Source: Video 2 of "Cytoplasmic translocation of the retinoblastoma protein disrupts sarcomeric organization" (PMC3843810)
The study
The authors grow human skeletal myoblasts, let them differentiate into multinucleated myotubes (HSMMs), expose them to the inflammatory cytokine TNF-α, and examine Rb, the organization of sarcomeres and the contractile activity of the cells.

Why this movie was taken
It is the TNF-α-treated condition of a contraction test; Video 1 is the untreated counterpart. Myotubes were pretreated with interferon-gamma, then kept in serum-free medium with TNF-α (100 ng/ml, added again every 24 h) for 2 days. Electric pulse stimulation (EPS), a method used to evoke contraction in cultured myotubes, was applied in parallel (40 V/60 mm, 1 Hz, 10 ms pulses). Single greyscale panel of live cells, apparently transmitted light, with no fluorescent marker described; 20× objective. Acquired at 15 frames per second; the 72 frames would span about 5 s if none were dropped. No clock, scale bar or label is visible in the frames seen.

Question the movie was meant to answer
Do TNF-α-treated myotubes show any beating under electrical pulses, and if so, which cells and how often?

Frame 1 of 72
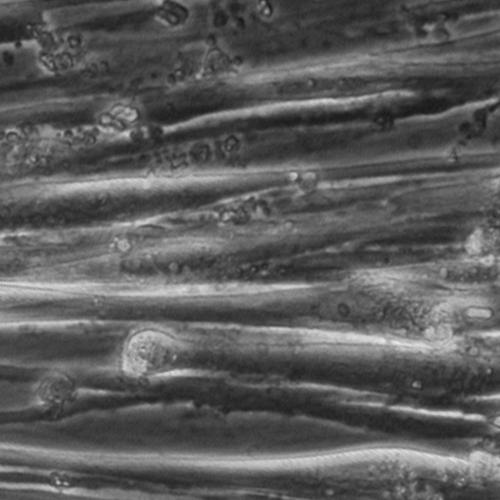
These are human myotubes, long multinucleated cells formed by fusion of myoblasts, packed side by side and sharing one axis, along which any force should act. In working muscle cells, a pulse depolarizes the membrane, voltage sensors open ryanodine receptors, and calcium leaves the sarcoplasmic reticulum. Calcium binding to troponin then lets myosin pull on actin, and sarcomeres in series add their small shortenings into a visible twitch. Calcium reuptake relaxes the cell before the next pulse. In the untreated film the beat advances by about 0.42 of a cycle per saved frame, or an equivalent alias. If those beats follow 1 Hz pulses, saved frames are probably about 0.4 to 0.6 s apart rather than 1/15 s, so elapsed time is safer counted in beat cycles.

The test is whether that chain still works after two days of TNF-α, which can depress muscle force in animals [PMC7642299]. A failure could lie in excitation, calcium release or the sarcomeres, and motion alone cannot separate these.

The myotubes remain elongated and attached, so the treatment has not destroyed the culture. Fine, regular oblique banding along one lower myotube may be sarcomeres, though without a marker or scale this is a guess. Rounded, granular bodies and clustered particles on the cells are probably dying cells and debris, not necessarily caused by TNF-α. They can serve as markers of movement, since a single frame cannot distinguish rest from contraction.

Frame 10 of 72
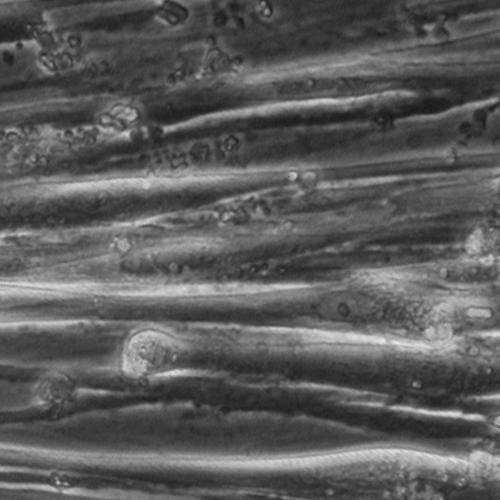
The myotubes make no twitch that the eye can follow over this interval. The large rounded cell and the cell edges around it neither shorten nor bulge, and its granular neighbour holds still.

One place is not completely quiet. A bright granular body, lying near the field edge on the myotubes beside the granular one, sways to and fro along the shared axis. Its swing is less than a hundredth of the large rounded cell's width, barely above the noise, but it has the same rhythm per frame as the beating in the untreated film. It could be a very weak response to the pulses, or a passive tug from a cell contracting elsewhere. If the two films were stimulated and saved alike, about four beat cycles have passed, so the general stillness already means that most cells here failed to excite, failed to release calcium, or developed too little force to shorten visibly against their attachments. A sway this small needs to repeat in step before it counts as a response.

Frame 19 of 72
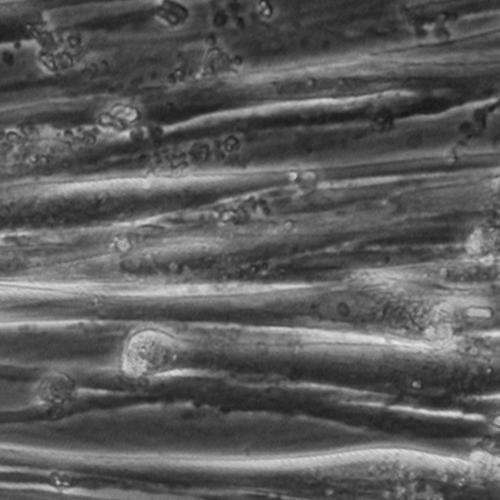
Most myotubes still do not twitch, and the silence now carries more weight, because about eight beat cycles have passed since the start if this film was stimulated and saved like the untreated one. The large rounded cell keeps its position along the shared axis, and no cell edge visibly shortens and recoils. Frames come only about twice per cycle, so one brief twitch could slip between them, but successive cycles are caught at different moments and a regular beat could not hide for long.

The bright granular body beside the granular myotube keeps its minute sway, in the same phase as before. A repeat in step makes chance less likely and suggests that the stimulator is driving it.

Elsewhere the cells probably fail to turn a pulse into shortening. Disordered sarcomeres, which the study examines, could leave calcium-activated myosin without aligned filaments to pull on; failed excitation or calcium release would look the same. Weak, nearly isometric tension held by the attachments is also possible.

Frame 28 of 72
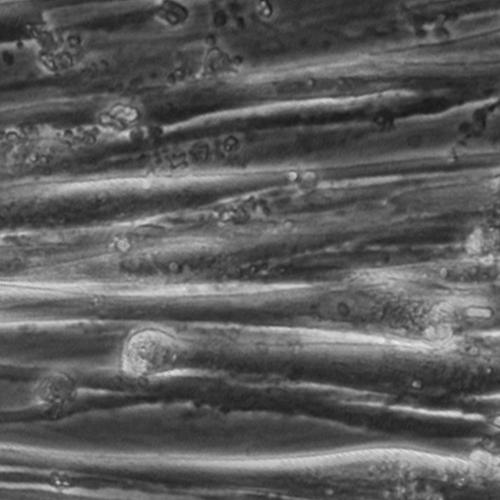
The myotubes again hold a constant length to the eye, with no twitch. The large rounded cell and the ring-shaped bodies on the upper myotubes keep their places along the shared axis.

The stillness of neighbours adds something. These cells are packed side by side, so a strongly shortening myotube would probably drag adjacent cells and the material lying on them. Only a trace of such motion appears: the bright granular body and the edges of the myotubes it lies on keep a rhythmic sway of less than a hundredth of the rounded cell's width. The sway could come from weak shortening in that strip or from a contractor just beyond the field edge pulling on it. Either way, there is no vigorous contractor in view. Nor do the cells slowly shorten or lengthen, so there is no sign of a contracture building or relaxing. In the still cells, weak tension held by the attachments remains possible, and the failing step, whether excitation, calcium release or sarcomere force, remains unresolved.

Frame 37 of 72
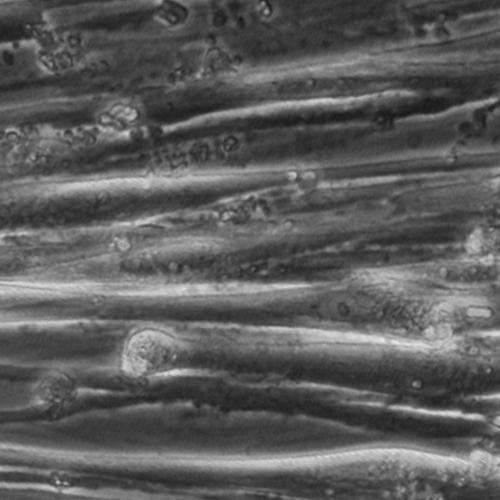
Most of these myotubes remain mechanically silent, which now weighs against a regular response strong enough to see. About fifteen beat cycles have passed if this film was stimulated and saved like the untreated one, and successive cycles are sampled at different moments, so repeated visible twitches should have shown. The large rounded cell and its granular neighbour hold their positions along the shared axis, without a pull and recoil.

The exception is the strip of myotubes carrying the bright granular body, which still sways minutely in step with earlier intervals. A myotube near its excitation threshold would be expected to skip pulses irregularly; this steadiness fits a small, regular response or a regular pull from elsewhere better. The unchanged outlines give no hint of rapid swelling or detachment, so the cells look intact but very weakly responsive, which probably reflects impaired coupling or force production rather than acute collapse. Blaming TNF-α depends on comparison with untreated myotubes.

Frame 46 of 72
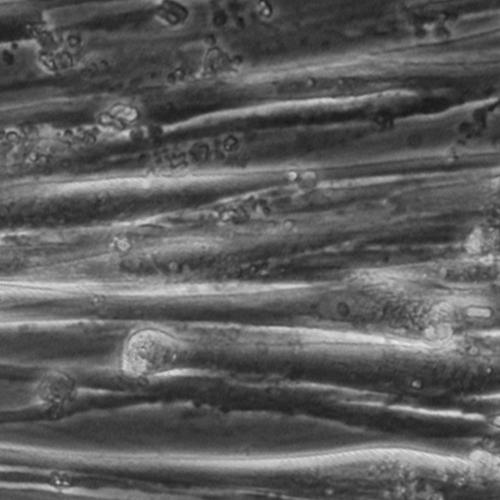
The myotubes still do not twitch visibly, and the large rounded cell and the granular myotube keep their positions. A contraction should carry the bodies on a cell along the fibre axis and then let them recoil, so I would not read a contrast change without displacement as activity, since video compression could produce it.

True displacement does persist in one strip. The bright granular body again sways along the axis by less than a hundredth of the rounded cell's width, in step with before, over another four or so cycles. About nineteen beat cycles have now passed if this film was stimulated and saved like the untreated one.

For the other cells, repeated failure fits a persistent block or weakness better than an occasional skipped pulse. The cells also show no gradual shortening, so nothing suggests sustained tension building between pulses. Disordered sarcomeres remain a plausible cause, but an isolated rare twitch or tension too small to shorten the cells is still possible.

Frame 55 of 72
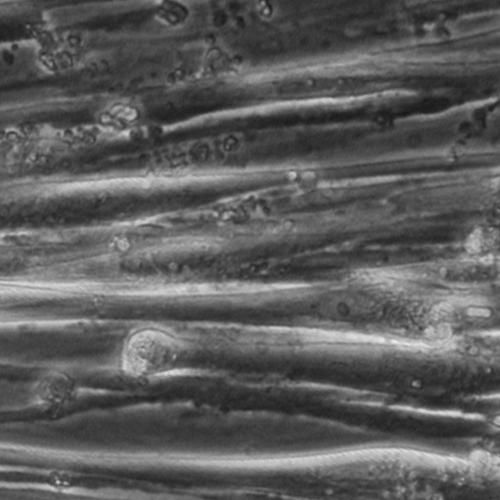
The myotubes keep a constant length to the eye, and no visible twitch occurs in this interval. The rounded cell and the ring-shaped bodies on the upper myotubes hold their positions along the shared axis, while the bright granular body beside the granular myotube continues its minute sway in step. About twenty-three beat cycles have passed if this film was stimulated and saved like the untreated one.

The lack of a strong twitch is shared by every myotube in view. Each is a separate syncytium with its own membrane and threshold, so chance skipping would be expected to spare some cells. A common cause is more likely: probably a TNF-α effect on sarcomere order, calcium release or excitability. Pulses failing to reach the dish is now less likely, because the small sway keeps the untreated culture's rhythm, and two cultures would hardly share it without the same driver. A generally weak preparation is another possibility, since human myotubes often contract poorly under electrical pulses [PMC6695424]. Interferon-gamma pretreatment is also a possible contributor, so the control must have had the same pretreatment and pulses.

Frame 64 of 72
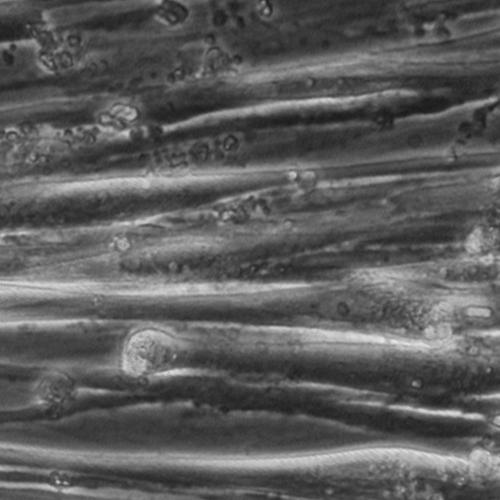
The granular myotube stays still, both as a whole cell and in its interior. Above and to the right of the large rounded cell, its dark oval body, probably a nucleus or nucleolus, keeps its distance from the coarse granules and the rounded cluster beside them. The small particle on the myotube below also holds its place.

This bears on the isometric alternative. Even with both ends anchored, a myotube with unevenly distributed sarcomeres would probably shorten in its stronger segments and stretch the weaker ones, shifting its contents back and forth. No such internal shuttling appears in this cell, so substantial hidden force is less likely here, although weak, evenly shared tension would remain invisible. The contrast with its neighbour is informative: the adjacent strip still sways minutely in rhythm, so the motion is local to a few myotubes and not a shaking of the whole dish.

About twenty-seven beat cycles have now passed if this film was stimulated and saved like the untreated one. The eye still counts no beats, and the failing step remains unresolved.

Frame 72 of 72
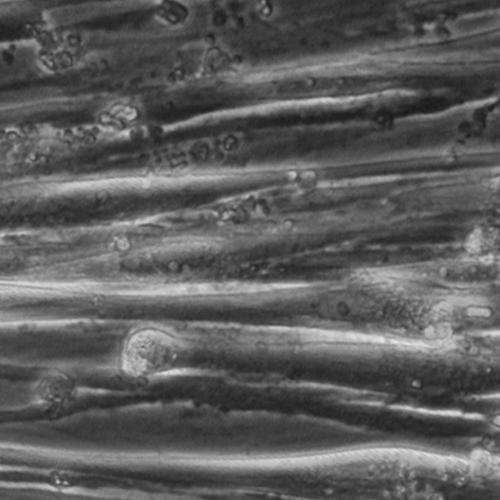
The myotubes end the record without a twitch that the eye can see, and at the length they had at the start. What remains is a trace of motion in a strip of adjacent myotubes, from the particle clusters on the central cells to the bright granular body near the field edge. Over about thirty beat cycles this strip has swayed in one phase, along its whole length, at the rhythm of the untreated beats. The swing is largest near the field edge, which suggests a pull from that side, though weak shortening within the strip is also possible. The large rounded cell and the lower and uppermost myotubes show no such rhythm.

The answer for this field is therefore no visible beating, with a minute pulse-like response in one strip. In the untreated film most of the field moves, by roughly eight times as much where movement is detected, so the treated cells respond far less, although one field of each cannot prove TNF-α is the cause.

Fine oblique banding persists on the lower myotube, regularly spaced. If it is sarcomeric, some myofibrils remain aligned, and complete sarcomere loss could not explain the silence in that cell; partial disorder, or failed excitation or calcium release, would remain possible.

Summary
Human myotubes are multinucleated cells built to turn an electrical pulse into shortening. Depolarization triggers calcium release, calcium lets myosin pull on actin, and sarcomeres in series add up their shortening along the cell's long axis. After two days of TNF-α, the myotubes here stayed elongated, attached and aligned, but none visibly shortened. At frames 19, 37, 55 and 72 the large rounded cell, the granular myotube and the lower cells kept the positions they had at the start, and no slow contracture built up or relaxed. One strip of adjacent myotubes was not fully silent: from the central particle clusters to a bright granular body near the field edge, it swayed to and fro by less than a hundredth of the rounded cell's width, in one phase throughout. Its rhythm per frame matched the beating in the untreated film, which suggests that the stimulator was running and drove it. The cells therefore appear structurally intact but mechanically almost silent. Motion alone cannot say whether excitation, calcium release or sarcomere force failed, though disordered sarcomeres are a plausible cause.

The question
To the eye, no myotube beats. Measured closely, a few neighbouring myotubes in one strip move at the untreated rhythm, either by contracting very weakly or because a contractor nearer or beyond the field edge pulls them. Detectable rhythmic motion covers about 5% of this field against about two thirds of the untreated one, and where present is roughly eight times smaller. The rhythm gives about 30 cycles in the clip (or about 41, since sampling at roughly two frames per cycle cannot separate the two). With 1 Hz pulses the saved frames would then be about 0.4 to 0.6 s apart, not 1/15 s, so rates in seconds are uncertain. An isolated brief twitch between frames could be missed. For TNF-α as the cause, the comparison is supportive but partial: it rests on one field per condition, and human myotubes often contract poorly under electrical pulses anyway [PMC6695424].

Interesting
1. Fine, regular oblique banding persists along the edge of the lower myotube, about one seventh of the rounded cell's width apart, yet that cell shows no rhythmic motion. It could be sarcomeres that remain ordered but do not shorten, which would point to failed excitation or calcium release in that cell. Confidence is good that the banding is real, moderate that it is sarcomeric, since there is no scale or marker. α-actinin staining of the same cell after calcium imaging under pulses would test it, and caffeine could bypass membrane excitation.

2. The swaying strip moves together in one direction along its length, more strongly toward the field edge. That fits a pull from a contracting segment on that side better than local shortening, which would draw material in from both sides. Confidence is high that the motion is real, low for its source. Calcium imaging with a wider field and faster frames would show which cell responds.

3. One myotube contains coarse granules next to a dark oval body, probably a nucleus or nucleolus, while most neighbours look smoother, and it stays still beside the swaying strip. This could be local lysosome, autophagosome or lipid accumulation, or early degeneration. Confidence is moderate that the granularity is real, low for its meaning. LC3, lysosome and lipid dyes with a viability marker, in treated and untreated cultures, would separate these.

